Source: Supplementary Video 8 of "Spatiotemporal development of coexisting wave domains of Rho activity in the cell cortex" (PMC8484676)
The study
The authors use a two-dimensional reaction-diffusion model of Rho GTPase (active and inactive forms, with F-actin as a local inhibitor) and compare its output with recordings of the cortex of starfish and frog cells.

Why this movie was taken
It puts a live recording next to a model run. Left panel: cortex of wild-type Xenopus laevis (frog) blastomeres. Embryos were injected at the 1-2 cell stage with EGFP-Utrophin, which labels F-actin (brighter means more F-actin), and mounted at about the 32-cell stage with the animal pole facing the cover glass. Right panel: computer simulation, not a cell, run with strong random noise (k0=0.25, s2=1.2, α1=3, α2=0.1). The legend describes the movie as F-actin; it does not say separately which model component is drawn on the right. Both panels are greyscale and show a cortex area of 64 x 64 µm. The file has 300 frames; no clock or scale bar is visible in the frames supplied, and the frame interval is not known here.

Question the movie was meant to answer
How does the F-actin signal in the frog cortex vary in space and time, and how does the simulation compare with it?

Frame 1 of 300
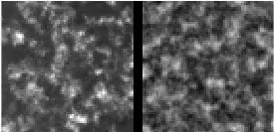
The frog blastomere cortex is a thin actin layer under the plasma membrane, controlled by Rho GTPase switching between an inactive form and an active, membrane-bound form. In work on frog and starfish cells, active Rho promotes its own activation through GEFs such as Ect2 and drives actin assembly through formins; the resulting F-actin then helps switch Rho off, probably by recruiting GAPs. Fast self-activation with delayed inhibition makes the cortex excitable, able to produce pulses or waves. The model reduces this to active Rho, inactive Rho and inhibitory F-actin, plus random noise, and the movie tests whether that suffices to reproduce the live pattern.

At this moment F-actin in the blastomere is unevenly assembled: Utrophin marks irregular clusters a few micrometres across, some joined into ragged strands, separated by broad areas of low F-actin. No coherent wavefront or spiral is evident, so assembly appears local and poorly coordinated, though one frame cannot show whether the clusters pulse, travel or persist. The simulated cortex is also patchy at a roughly similar scale, but its patches fill the area more evenly, with fewer empty stretches and fewer isolated intense foci. That would fit noise triggering activity everywhere, whereas the living cortex may have regional differences in excitability.

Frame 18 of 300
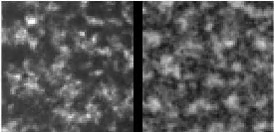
The blastomere cortex is turning F-actin over locally, with some clusters losing filaments while others form nearby. The intense cluster near the lower edge fades and gives way to a dimmer, broader arc, and the long strand through the middle thins and breaks up. Near the upper left, a focus that was only faint at frame 1 strengthens about 10 µm from an older one, which dims and spreads. Other clusters barely change, so the sites are not synchronised.

This answers the earlier question in part: some clusters are transient and change mainly in place, with no front sweeping across. At 10 µm, more than a patch width away, the strengthening focus is more easily explained by independent firing than by spread from the fading one, although handover into less inhibited cortex is not excluded, and Rho itself is not labelled.

The simulated patches also grow and fade gradually in place, several becoming rounder and more distinct. Noise plus delayed inhibition can thus give similar unsynchronised turnover, though the live foci remain sharper and more sparsely spread.

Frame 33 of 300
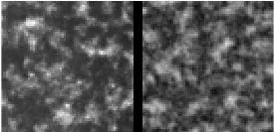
The blastomere cortex keeps redistributing F-actin, and some scattered foci now give way to larger connected assemblies. In the upper right, the small foci and the short strand above them lose filaments, while actin just below fills in steadily to form a continuous crescent. Near the lower edge, the left end of the arc grows in place into a dense patch several micrometres across as the arc's middle thins. The upper-left focus persists and broadens while its older neighbour fades, so lifetimes differ between sites.

The crescent bordering fading foci would fit short-range spread of Rho activity into less inhibited cortex, with older actin disassembling behind it. However, part of the crescent was already present, so independent growth and merging remain possible; no long-range wave appears.

In the simulation, two neighbouring patches join into an oblique bar while a patch below disperses. Local coupling through diffusion probably links noise-triggered sites, giving similar merging, though the live cortex still keeps clearer actin-poor areas.

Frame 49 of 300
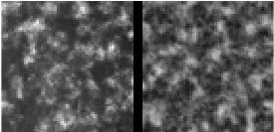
The blastomere cortex now dismantles some of the larger assemblies that had just formed. The upper-right crescent loses F-actin along its left and middle, leaving two compact foci, the right one still intense, so its parts turn over independently rather than as one unit. The dense patch near the lower edge loosens into a ragged ring, perhaps because inhibition is strongest where actin accumulated first.

Below the upper-left focus, which has persisted since frame 18, actin builds up step by step into a strand ending in a new focus. A short streak also assembles near the left edge in previously dimmer cortex. The strand would fit short-range spread of Rho activity, but the streak has no obvious parent and looks more like local triggering.

The simulation does both too: its oblique bar shrinks to a round patch, the broad patch to its left fragments, and a ridge extends obliquely into a new focus. Diffusive coupling under strong noise probably carries activity only a few micrometres before it dies out.

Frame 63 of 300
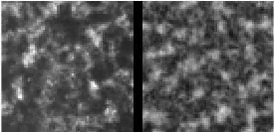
The blastomere cortex shifts F-actin assembly to neighbouring sites as older clusters run down. In the upper right, the intense focus left from the crescent dims slowly, then loses most of its F-actin by frame 63. Over the same period, a faint strand above the crescent's fading left part thickens into a dense, elongated cluster. Rho activity escaping into less inhibited cortex would fit this handover, but growth starts before the old focus collapses, so its disappearance cannot be the trigger.

Another focus, below the actin-poor gap, intensifies almost in place until about frame 56 and then stays strong, more like local firing. The long-lived upper-left focus finally disperses while the end of its strand broadens, and the lower-edge ring dissolves into a weak mesh. The gap itself stays nearly empty, perhaps because it is less excitable.

The simulation also fills an oblique bridge between central patches while its lower-left patch weakens, but its changes are softer, without such intense foci.

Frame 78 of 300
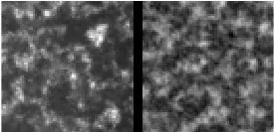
The blastomere cortex runs assembly and disassembly side by side, with several clusters at different stages of their cycle. The elongated upper-right cluster fills in between its arms, mostly by frame 68, becoming a compact triangular patch that then stays strong. This fits a local burst of Rho-driven polymerisation that stops spreading once inhibition builds. The lower-right cluster also grows denser, more slowly. Meanwhile the focus below the actin-poor gap, strong since about frame 56, shrinks to a small remnant, and the left-hand cluster loosens into a dimmer, broader patch: both built up and then ran down close to where they formed, as expected of local pulses.

The weak mesh in the lower middle clears to leave an actin-poor area with scattered foci around it. The older gap remains nearly empty, so low-actin cortex does not necessarily re-fire promptly.

The simulation likewise deepens a low area, bordered by arcs, while patches below join into an oblique band. Such borders could reflect short-range spread around inhibited cortex, though chance neighbours under strong noise would look similar.

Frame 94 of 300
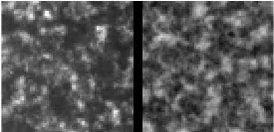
The blastomere cortex now runs down its two largest assemblies, and does so unevenly. The triangular upper-right patch loses F-actin progressively from its left side until about frame 89, leaving a dimmer remnant of its right arm. The lower-right cluster likewise thins on its left while its right edge stays intense. Because the surviving edges barely advance, this is local disassembly rather than a moving wave; perhaps the parts that polymerised first, or are most inhibited, disassemble first.

Elsewhere smaller sites build up: a short bar in the upper middle strengthens, compact foci assemble along the lower edge, and a ragged strand forms at the right edge as the focus there disperses. That strand could be short-range spread, whereas the separate foci look more like independent firing. The lower-middle gap remains actin-poor.

In the simulation, an arm grows obliquely from a central patch, then brightens into a nearly separate focus as its link fades, while the arc and band below consolidate into a column. Diffusive coupling probably gives this spread and splitting, but without the live cortex's strong contrast.

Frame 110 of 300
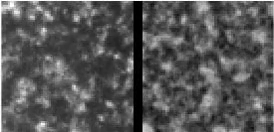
The blastomere cortex finishes dismantling its two large right-hand assemblies while building weaker, more diffuse ones near its centre. The triangular remnant loses F-actin until only a thin strand is left, and a compact focus assembles at its lower end, on the border of the persistently empty gap. In the lower-right cluster, the dense edge that had outlasted the rest now disperses, leaving a focus at the upper-left end. Its earlier survival was therefore probably delayed turnover, not lasting stability.

The central cortex gradually gains a broad, mottled patch, and actin also spreads along the right side of the lower-middle gap, narrowing it. That cortex can evidently be refilled, whereas the older gap remains actin-poor. Separate foci near the top and bottom edges look more like local firing.

In the simulation, patches now glide as well as grow. The column slides about 2 µm sideways with its crest intact, and a weaker central crest moves about 4 µm the opposite way to form an oblique patch that links with the column's top; the curved strand to the left breaks up and a separate focus arises. Activity feeding into less inhibited ground on one side would give such short travel, which the live clusters lack: they change mainly in place.

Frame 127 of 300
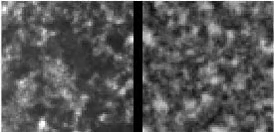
The blastomere cortex shifts F-actin assembly into the lower central region while the cortex above and to the right empties further. The mottled central patch keeps its place but gains actin along its lower-right side, forming a diffuse oblique band, and the loose clusters right of the lower-middle gap tighten into a strand by about frame 119. Gradual filling between existing sites would fit short-range spread of Rho activity, though parallel local growth is possible.

Elsewhere, the compact focus at the foot of the old triangular remnant spreads and dims, and the upper-left corner foci weaken. New foci build at the right edge and below it as the right-edge strand fades. The lower-edge focus stays intense throughout, so lifetimes still vary widely. Actin-poor areas now join into one broad region, again suggesting low local excitability or lasting inhibition.

In the simulation, the right end of an arc peaks about 10 frames after its left end, some 7 µm away, but no crest crosses between them, so this looks like staggered firing at two sites rather than a wave. The column's lower patch does travel, its crest having slid about 5 µm sideways since frame 78, while a nearby patch narrows into a hook.

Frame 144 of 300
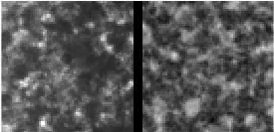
The blastomere cortex breaks its diffuse assemblies down into fewer, compact foci. In the lower centre, the oblique band loses F-actin along its length, leaving a weak mesh and a compact focus at its lower end, while the lower-right cluster fades beside a surviving right-edge strand. Near the upper right, the loose patch bordering a small actin-poor pocket thins as two foci strengthen on the pocket's rim, forming a crescent by about frame 138. The pocket itself does not fill, so activity probably shifts only to nearby, less inhibited cortex, though actin filaments gathered by contraction could look similar.

A separate upper-left focus builds from about frame 135 and fits local firing. The lower-edge focus still persists, which a simple brief pulse does not explain; repeated firing or stabilised filaments might.

In the simulation, a lower oblique bar also condenses into a round patch as its upper arm fades, while two central patches join as the left one dims. The model therefore reproduces both condensation and linking, but not the broad actin-poor region.

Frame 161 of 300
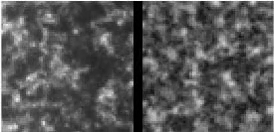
The blastomere cortex rebuilds F-actin in two areas it had recently cleared. The lower-right area, whose large cluster had dispersed, refills from about frame 150, first as a loose ring and then as a dense patch, strongest at its top. Such re-firing fits inhibition that decays as old filaments disassemble, so cleared cortex can become excitable again. Yet the broad actin-poor region beside it stays nearly empty, which suggests lower local excitability there rather than lingering inhibition alone.

The weak central mesh also thickens into a branched patch with a short arm reaching the gap's border, while the compact focus below it disperses by about frame 150. The crescent's two foci fuse as its lower end dims. The long-lived lower-edge focus finally weakens, so it was long-lived, not permanently stabilised.

In the simulation, the round patch fades at its lower left while the cortex on its far side, about 7 µm away, brightens from a dimmer state into an arc. Activity is therefore relayed sideways rather than merely cleared unevenly, as expected if it feeds into less inhibited ground, though noise may set the direction. Separate central foci and an oblique bar sharpen meanwhile.

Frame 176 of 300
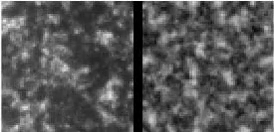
The blastomere cortex clears its lower middle again while F-actin gathers along the edges of that area. This cortex had emptied by frame 78 and refilled by frame 127, so repeated cycling now looks likely here, as expected if inhibition decays between bursts. Clearing is gradual, with the faint mesh and horizontal strand mostly gone by about frame 171. The left-hand cluster just above also disperses, while a branched mesh with small foci assembles below it, which would fit either short-range spread of Rho activity or separate firing.

The refilled lower-right patch opens into an upward-curving arm and a separate lower strand, so its parts again turn over independently. In the upper-left corner, scattered foci consolidate into one dense patch as actin just below thins. The upper-right crescent loses its lower tail but widens above.

In the simulation, a right-hand focus fades into a diffuse oblique patch while the central bar below it barely moves. Site lifetimes therefore vary there too, perhaps because noise sustains some sites longer.

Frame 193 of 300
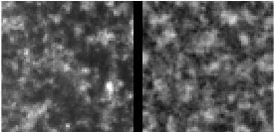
The blastomere cortex organises scattered F-actin into a longer assembly at its lower left. The branched mesh and small foci there merge by about frame 187 into an oblique band nearly 20 µm long, mainly by filling between existing sites and extending toward the cleared lower middle. Short-range spread of Rho activity would explain this, but contraction aligning existing filaments could also make a band.

The lower-right patch does the opposite: its upward arm shrinks into one intense focus while the strand below thins, so condensation and linking coexist. The central mesh and upper-left patch dim gradually. A faint strand also enters the right side of the actin-poor region, showing that this margin can assemble actin, while its core remains nearly empty.

In the simulation, a focus and neighbouring arc merge into a broad oblique patch, mostly by frame 187. The central bar that had barely moved now breaks up, and a new oblique bar forms nearby. Its earlier persistence was therefore only delayed turnover, as in the live foci.

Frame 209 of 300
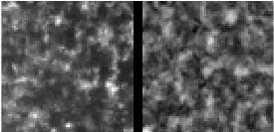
The blastomere cortex assembles F-actin across part of its long actin-poor region while dismantling the lower-left band. The faint strand thickens along its length and by about frame 204 links the upper-right cluster to the intense lower-right focus, leaving dark cortex on both sides. The earlier idea of one broad, poorly excitable region therefore needs narrowing: at least this strip can polymerise actin. Short-range spread of Rho activity could bridge the clusters, but contraction pulling filaments into line is also possible.

The lower-left band thins along its length, mostly by frame 201, leaving a compact focus near its middle, so even a 20 µm assembly is short-lived. Beside the lower-right focus, scattered foci join into a hook around a small dark pocket, while a horizontal streak builds near the left edge.

In the simulation, the broad oblique patch condenses into a focus, central foci link into a horizontal chain, and a curved strand forms to their left as older patches fade. Diffusive coupling can thus also make strands, though weaker in contrast.

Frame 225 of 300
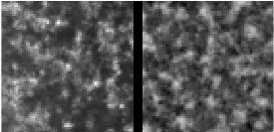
The blastomere cortex breaks up the strand that had bridged its actin-poor region. The intense lower-right focus disperses first, mostly by frame 217, into a diffuse patch reaching further down with small foci at its end. The strand's upper part then thins, leaving an isolated zigzag segment by about frame 222. The bridge was therefore transient, and dark cortex on both sides stayed low, so activity did not spread sideways from it. The hook likewise loses its left side while one focus survives.

Assembly shifts to the left half: foci beside the upper-middle focus build into a row by about frame 222, an oblique strand forms below them, and the left-edge streak weakens as actin fills in beneath it. This fits short-range spread, although separate firing is possible.

In the simulation, a broad, faint patch condenses gradually into a round focus, while the horizontal chain loses its middle and a bright focus fades into a vertical strand. Noise and diffusion can thus make and break links too.

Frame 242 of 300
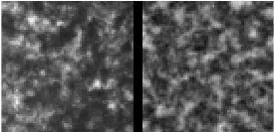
The blastomere cortex finishes clearing its former bridge: the zigzag remnant loses F-actin, mostly by frame 233, and the two foci below it reduce to one. An intense focus at the lower edge also dims, mainly by about frame 231. Dark cortex now runs through much of the bridged strip again, so one round of assembly did not make it lastingly active.

Assembly continues on the left. The upper-left row gains a strong focus at its far end from about frame 239 as its older foci weaken, and actin filling in beneath the fading left-edge streak concentrates into a focus. In the upper middle, the short upright bar extends downward into an oblique wedge. Growth next to existing actin fits short-range spread of Rho activity, although contraction could also concentrate filaments.

In the simulation, a vertical strand fades while an arch forms beside it, two oblique bars sharpen, and a lower-right patch gives way to a ring around a dark centre. That ring could be activity surrounding an inhibited core, though strong noise could arrange it by chance.

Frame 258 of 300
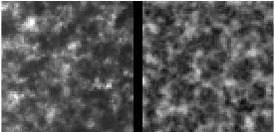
The blastomere cortex condenses several extended assemblies into compact foci while F-actin is lost around them. The upper-left row dims except for its intense far-end focus, and the oblique wedge loses its upper arm, mostly by about frame 253, leaving a focus near its foot. The weak mesh at the lower left likewise gives way to a short upright patch from about frame 250. Disassembly around a site that is still polymerising would explain this, though contraction gathering filaments remains possible.

On the lower right, the intense focus fades gradually while its neighbour, about 6 µm away, brightens until about frame 253. Actin was already present there, so this looks more like staggered turnover than a travelling wave. The left-edge focus changes little. A focus near the middle of the field, strong since about frame 169, also still holds its place to within about 1.5 µm; such persistence needs repeated firing or stabilised filaments rather than one brief pulse.

In the simulation, the central oblique bar breaks up while patches beside and below it link into an upright chain, and two lower-left bars join. A lower-right strand condenses into a focus. The model has no contraction, so diffusion, inhibition and noise alone can yield such condensation.

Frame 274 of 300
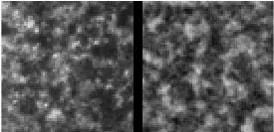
The blastomere cortex breaks several compact foci into scattered small ones, reversing the condensation seen up to frame 258. The intense upper-left focus fades gradually into a loose cluster, most clearly by frame 274, while the left-edge focus disperses from about frame 263, leaving small foci around a dark pocket. Loss from the centre would fit inhibition strongest where F-actin was densest. The lower-left focus instead broadens sideways, so neighbouring sites remain unsynchronised. Actin also fills much of the oblique dark streak on the left, and small foci assemble along the upper rim of the right-hand actin-poor pocket, whose interior stays empty. Such rim assembly fits activity confined to less inhibited or more excitable cortex.

In the simulation, separate upper-right patches merge into an arch over a dark core roughly 10 µm wide, mostly by frame 269, as the brightest patch fades. The arch does not sweep outward, so this looks like local linking around inhibited cortex, not an expanding wave, although noise may have set the shape.

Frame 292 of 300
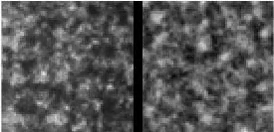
The blastomere cortex disperses its upper-left cluster and rebuilds F-actin at separate sites. That cluster is mostly gone by frame 280, while a focus strengthens near the left-hand middle from about frame 283, between two broader patches. A short oblique streak also assembles near the lower edge, and the lower-left corner fills in. These sites are well apart and share no front, so local firing fits better than a travelling wave. The lower-left pocket stays empty as actin gathers around it, but the right-hand pocket narrows as weak actin enters its margins, so even persistently poor cortex is not fully refractory.

In the simulation, the arch over the dark core breaks up, leaving a compact focus on its left arm, so it was a transient link. An upper-middle strand condenses into a bright focus by about frame 286 as the broad patch above it fades and splits. Noise, diffusion and delayed inhibition thus reproduce this unsynchronised turnover, though not the live cortex's lasting actin-poor areas.

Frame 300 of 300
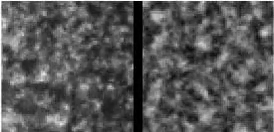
The blastomere cortex ends the movie still turning over F-actin site by site. The left-middle focus stays strong while the broader patch to its right gradually loses filaments, and a focus at the lower centre strengthens as the short streak in the upper right fades. Weak actin now blurs much of the right-hand pocket and begins to enter the lower-left one, whereas the lower-right pocket stays empty. Recovery from inhibition could explain the refilling, but lasting differences in excitability probably also matter.

In the simulation, a focus right of centre lengthens obliquely by about frame 297 as its peak dims, fitting diffusive spread limited by inhibition, while the brighter focus nearby barely changes. A patch below it fills in.

Over the whole movie, both cortices turn over in unsynchronised patches of similar width, but their timing differs. Simulated sites recur about every 100 frames, with sites 7-9 µm away in the opposite phase, and patches often glide; live sites show no common rhythm, stay put more and leave actin-poor areas. Noise, diffusion and delayed inhibition thus reproduce patch size and irregularity better than timing or lasting regional differences. Without a Rho label, that mechanism remains inferred in the living cortex.

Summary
The frog blastomere cortex repeatedly assembles and dismantles F-actin at scattered sites. In the proposed mechanism, active Rho amplifies itself and drives actin assembly, and F-actin then locally inhibits Rho; only F-actin is labelled here, so this remains inferred. With no clock, times are frame numbers. Early on, Utrophin marks sparse clusters a few micrometres across, separated by actin-poor cortex (frame 1). A compact triangular patch forms by about frame 78 and is nearly gone by frame 110. The lower middle empties by frame 78, refills by frame 127 and clears again by frame 176, as expected if inhibition decays between bursts. A band about 20 µm long forms by frame 193 and breaks up by frame 209; a strand then bridges part of the actin-poor right side and has fragmented by frame 225. By frame 300 the strongest foci have given way to more numerous, less intense ones. Simulated patches grow, link and split too, but their sites recur about every 100 frames, with sites 7-9 µm away in the opposite phase, and their patches often glide several micrometres.

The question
The movie answers this partly. F-actin in the live cortex varies as irregular, unsynchronised patches and short-lived strands, which change mostly in place; no sustained wave crosses the field. In both panels the signal loses half its correlation within about 2.5 µm and 17-20 frames, so the simulation matches patch width and, if both panels run at the same rate, decay time. It differs in what follows: the live cortex shows no common recurrence time within 300 frames, whereas the simulation oscillates with a period near 100 frames. About a quarter of the live cortex stays actin-poor for more than 100 consecutive frames, against about 2% of the simulated one, and live foci stand out more sharply from their surroundings. Both panels are rescaled to the same mean and contrast in every frame, so total F-actin cannot be followed, and a similar pattern does not prove the mechanism.

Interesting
First, the live pattern becomes less dominated by intense foci, most clearly after about frame 270, without a change in patch width. Excitability may change with the cell cycle: in frog embryos, actin wave amplitude outside the furrow falls to a minimum midway through mitosis [PMC10918254]. Focus drift could contribute. I am confident of the shift, not its cause. Imaging Rho, F-actin and a membrane marker through a timed cycle would test this.

Second, some right-hand cortex stays actin-poor; one gap several micrometres wide remains nearly empty from about frame 37 to 230. Local shortage of Ect2 or excess RhoGAP could explain this, though cell curvature may darken the right margin. I am confident of the persistence, unsure of the cause. Co-imaging Rho, Ect2 and a RhoGAP, or activating Rho there with light, would help.

Third, some foci last far longer than most: one at the lower edge (about frames 97-161) and one near the centre (about frames 169-270), which holds its place to within about 1.5 µm. Repeated firing, stabilised filaments or contraction are possible; confidence is high for lifetime, low for mechanism. Tracking actin turnover by photobleaching and inhibiting myosin would help separate them.

